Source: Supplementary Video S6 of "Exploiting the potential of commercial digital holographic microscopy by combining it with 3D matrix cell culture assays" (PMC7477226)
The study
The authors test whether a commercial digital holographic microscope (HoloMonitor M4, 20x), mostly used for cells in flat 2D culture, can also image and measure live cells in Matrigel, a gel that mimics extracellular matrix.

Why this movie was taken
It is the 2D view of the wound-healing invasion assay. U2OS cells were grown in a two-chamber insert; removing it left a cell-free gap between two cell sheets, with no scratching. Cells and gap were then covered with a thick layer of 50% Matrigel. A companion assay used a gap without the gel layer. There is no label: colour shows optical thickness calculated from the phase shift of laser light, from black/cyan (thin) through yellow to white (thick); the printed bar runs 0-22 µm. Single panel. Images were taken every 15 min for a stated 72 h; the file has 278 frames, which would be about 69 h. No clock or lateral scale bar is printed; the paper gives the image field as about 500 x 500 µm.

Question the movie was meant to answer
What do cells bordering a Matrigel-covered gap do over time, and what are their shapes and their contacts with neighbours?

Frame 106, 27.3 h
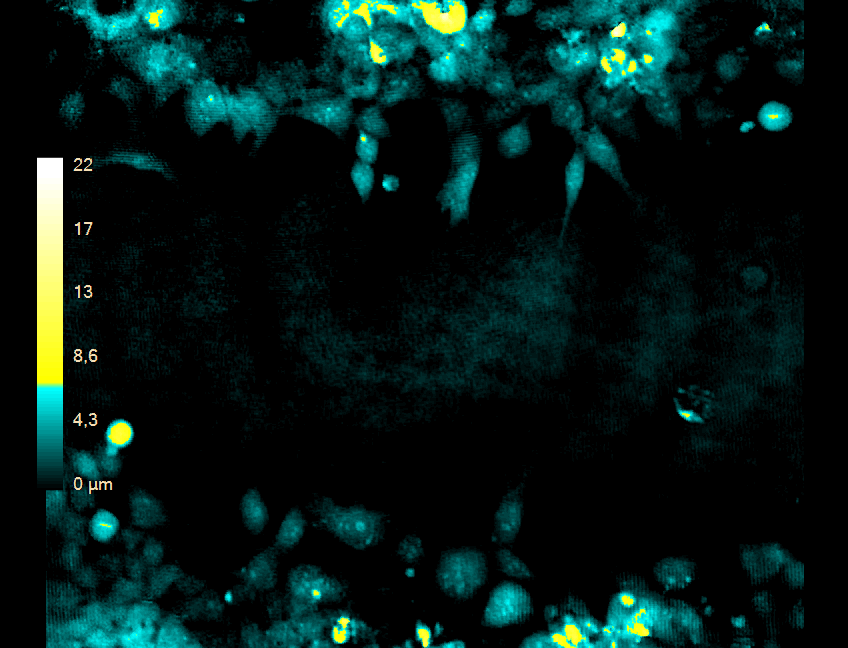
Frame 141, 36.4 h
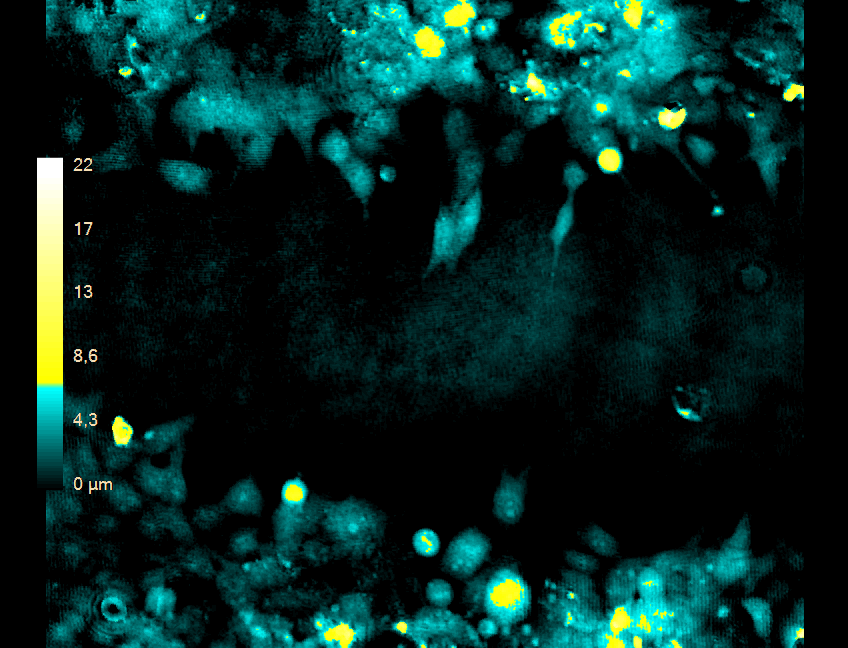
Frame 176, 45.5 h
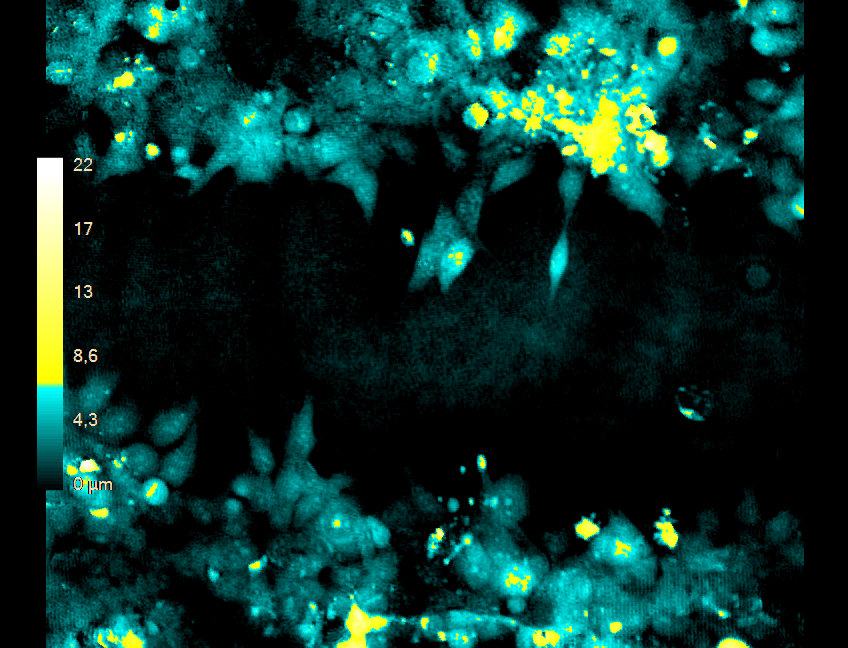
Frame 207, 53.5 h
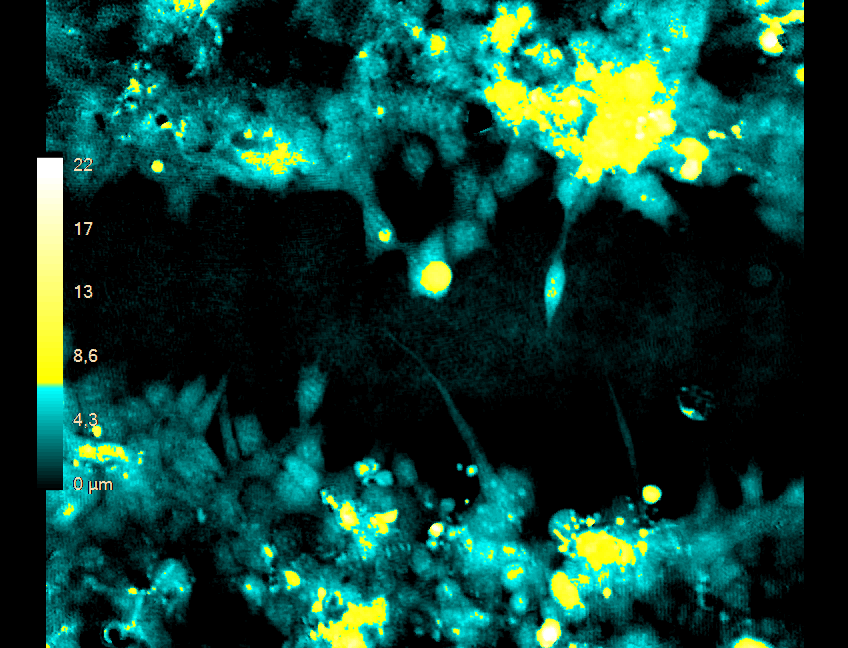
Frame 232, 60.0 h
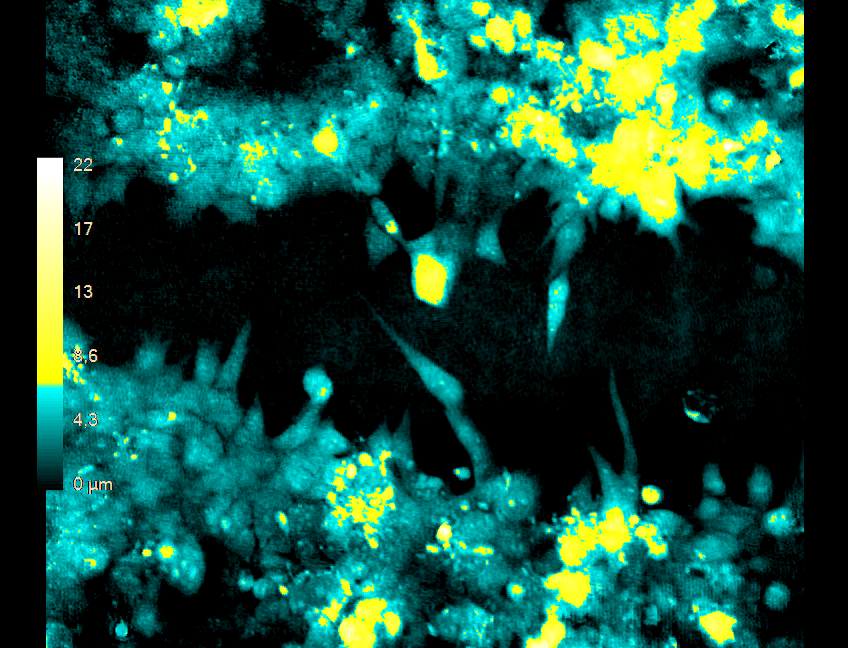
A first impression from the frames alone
Daughters of a dividing leader stay joined end to end by a thin neck for about a cell cycle. Seen: after the leader becomes two bodies at 32.2 h, the front and rear cells are joined by a narrowing neck in the sampled frames from 34.8 to 55.4 h. The neck lengthens to a thread, then thickens again. The front cell divides again at 58.2 h. The link breaks only when the follower rounds (61.6 h) and is restored by 62.1-63.7 h. Known: cytokinetic bridges are usually cut within hours, and U2OS cells hold neighbours loosely. Inference: the file may be held by a persistent midbody bridge, a tunnelling-nanotube-like link, or a repeatedly renewed adhesion. Division could thus build the strand as a clonal file instead of recruiting neighbours.

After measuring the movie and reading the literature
Sister cells' neck fades, then grows back
One cell leading invasion into a gel-covered gap divides, and the neck between its daughters fades to the limit of the display after about 6 hours and then grows back, which fits renewed contact better than one lasting bridge, although no label was used to test this.

The film shows osteosarcoma cells invading a gap under Matrigel. The first reader proposed that the daughters of a dividing leader stay joined by a thin neck for about a cell cycle, building the strand as a clone. What the idea needs, labels for membrane, midbody and lineage, does not exist here. So only visible shape can be judged, in one pair.

The start is real. The leader is two bodies at frame 125 (32.2 h), one behind the other along the track. The neck then narrows smoothly. I converted colour to thickness and measured the weakest point on the best path between the cells. It falls from 1-4 µm to about 0.4 µm by frames 143-147, is zero in raw pixels in 5 of the 8 frames 148-155, and regrows above 1 µm. The 3D view of the same recording agrees. Against a clean break, 3 of those 8 frames keep a faint link, and the display is clipped at zero. The authors warn that fine protrusions are beyond this instrument. A hidden thread is therefore possible, but nothing requires one.

The later half is uncertain. The following sister rounds and becomes two bodies at 207-210, probably a mitosis 22 h after its birth. A right-hand neighbour joins the neck from about 186 and streams in at 212-217. The follower that divides at 238-239 does so 7.5 h after that mitosis, so I favour the neighbour, at about 60%. Nuclei overlap at 210-217, and front-cell intervals here range from about 16 to 26 h, so the sister or its daughter remains possible.

Comparison narrows the claim. Of three dividing upper-rim front cells, one shows a fading and regrowing neck. In the second, sisters stay in broad contact for 7-8 h, then a neighbour lies behind the front cell. In the third, sisters cannot be followed. Necks also appear without recent division: this leader was tethered to rim cells beforehand, and one cell in sparse Matrigel extends a new neck to another.

The best account is ordinary cytokinesis, perhaps with slow abscission, then renewed contact in a shared track; cause untested. The paper already reports neighbours following leaders through the trail, without mentioning division, and its Figures 3 and 4 plot no cell pairs. Nearest published work covers division near strand tips, tension-driven abscission and long sister bridges in stem cells. Interest is low to modest.

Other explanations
For the link (A):
1. One bridge persists below the display floor through the low window (about 8%). For: cells stay aligned; faint link at 150, 152 and 155. Against: zero at five frames; the later link is broad and cell-like.
2. Contact never lost, only a cell tail thinned below detection, without a cytoplasmic bridge (about 18%). For: the flicker, and the one-level display step. Against: dark gap of 3-5 µm at four frames.
3. Tunnelling-nanotube-like link (about 4%). For: thin and straight. Against: becomes a cell-sized process. Untestable without label.
Slow abscission (bridge lasting up to about 6 h and then cut or pulled) and re-extension along a retraction fibre are versions of the best explanation, not separated by this film. Literature: abscission 1.5 h in HeLa and 8.2 h in mouse ES cells.

For the late follower (B):
4. The sister stays follower and first divides at 238, after about 29 h (about 25%). For: plausible cycle length. Against: rounding and two bodies at 210.
5. A daughter of the sister is the follower and divides 7.5 h later (about 15%). For: the lower daughter sits at the top of the neck at 210-211. Against: shorter than either interval measured here.

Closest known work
Nearest: PMC7477226 (source; opened in part): same movie, leaders followed by neighbours in the trail. Left as new: that one front cell's division supplied its follower for some hours and that their neck faded and regrew.
PMC11348062 (opened at keyword passages): MDA-MB-231 3D invading strands; 163 tracked cells, most moving towards the tip before dividing. Same: division near the tip of a strand. Differs: cell-cycle reporter and many cells; no sister neck in the passages read.
PMC5823655 (opened at keyword passages): fibroblasts held in suspension finish abscission by traction rupture, over 95% within 9 h on stiff and 40% on soft fibronectin. Same: long-lived link, matrix dependence. Differs: detached and re-plated cells, midbody markers.
PMC7594744 (opened at keyword passages): sister ES cells bridged 8.2 ± 3.8 h, HeLa 1.5 ± 0.5 h. Same: long sister links. Differs: tubulin-labelled bridges, no invasion.
No hit in four further searches described this sequence; titles and openings only.

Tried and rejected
A first automatic tracker drifted into the bright rim; its numbers were discarded. The neck was then measured between hand-placed, interpolated end points with local snapping, at three smoothing levels for frames 140-165. After about frame 207 the end points are crowded and values approximate. My first reading of pair 2 as sisters still touching at about 11 h was wrong: denser sampling shows a neighbour behind the front cell by 134-137 (correcting). A high-pass view did not resolve which nucleus enters the neck at 210-218. Local thickness as proof of the sister's mitosis was dropped as non-specific. Sister pairs in the no-gel movie were not tracked, so no rate comparison is offered.

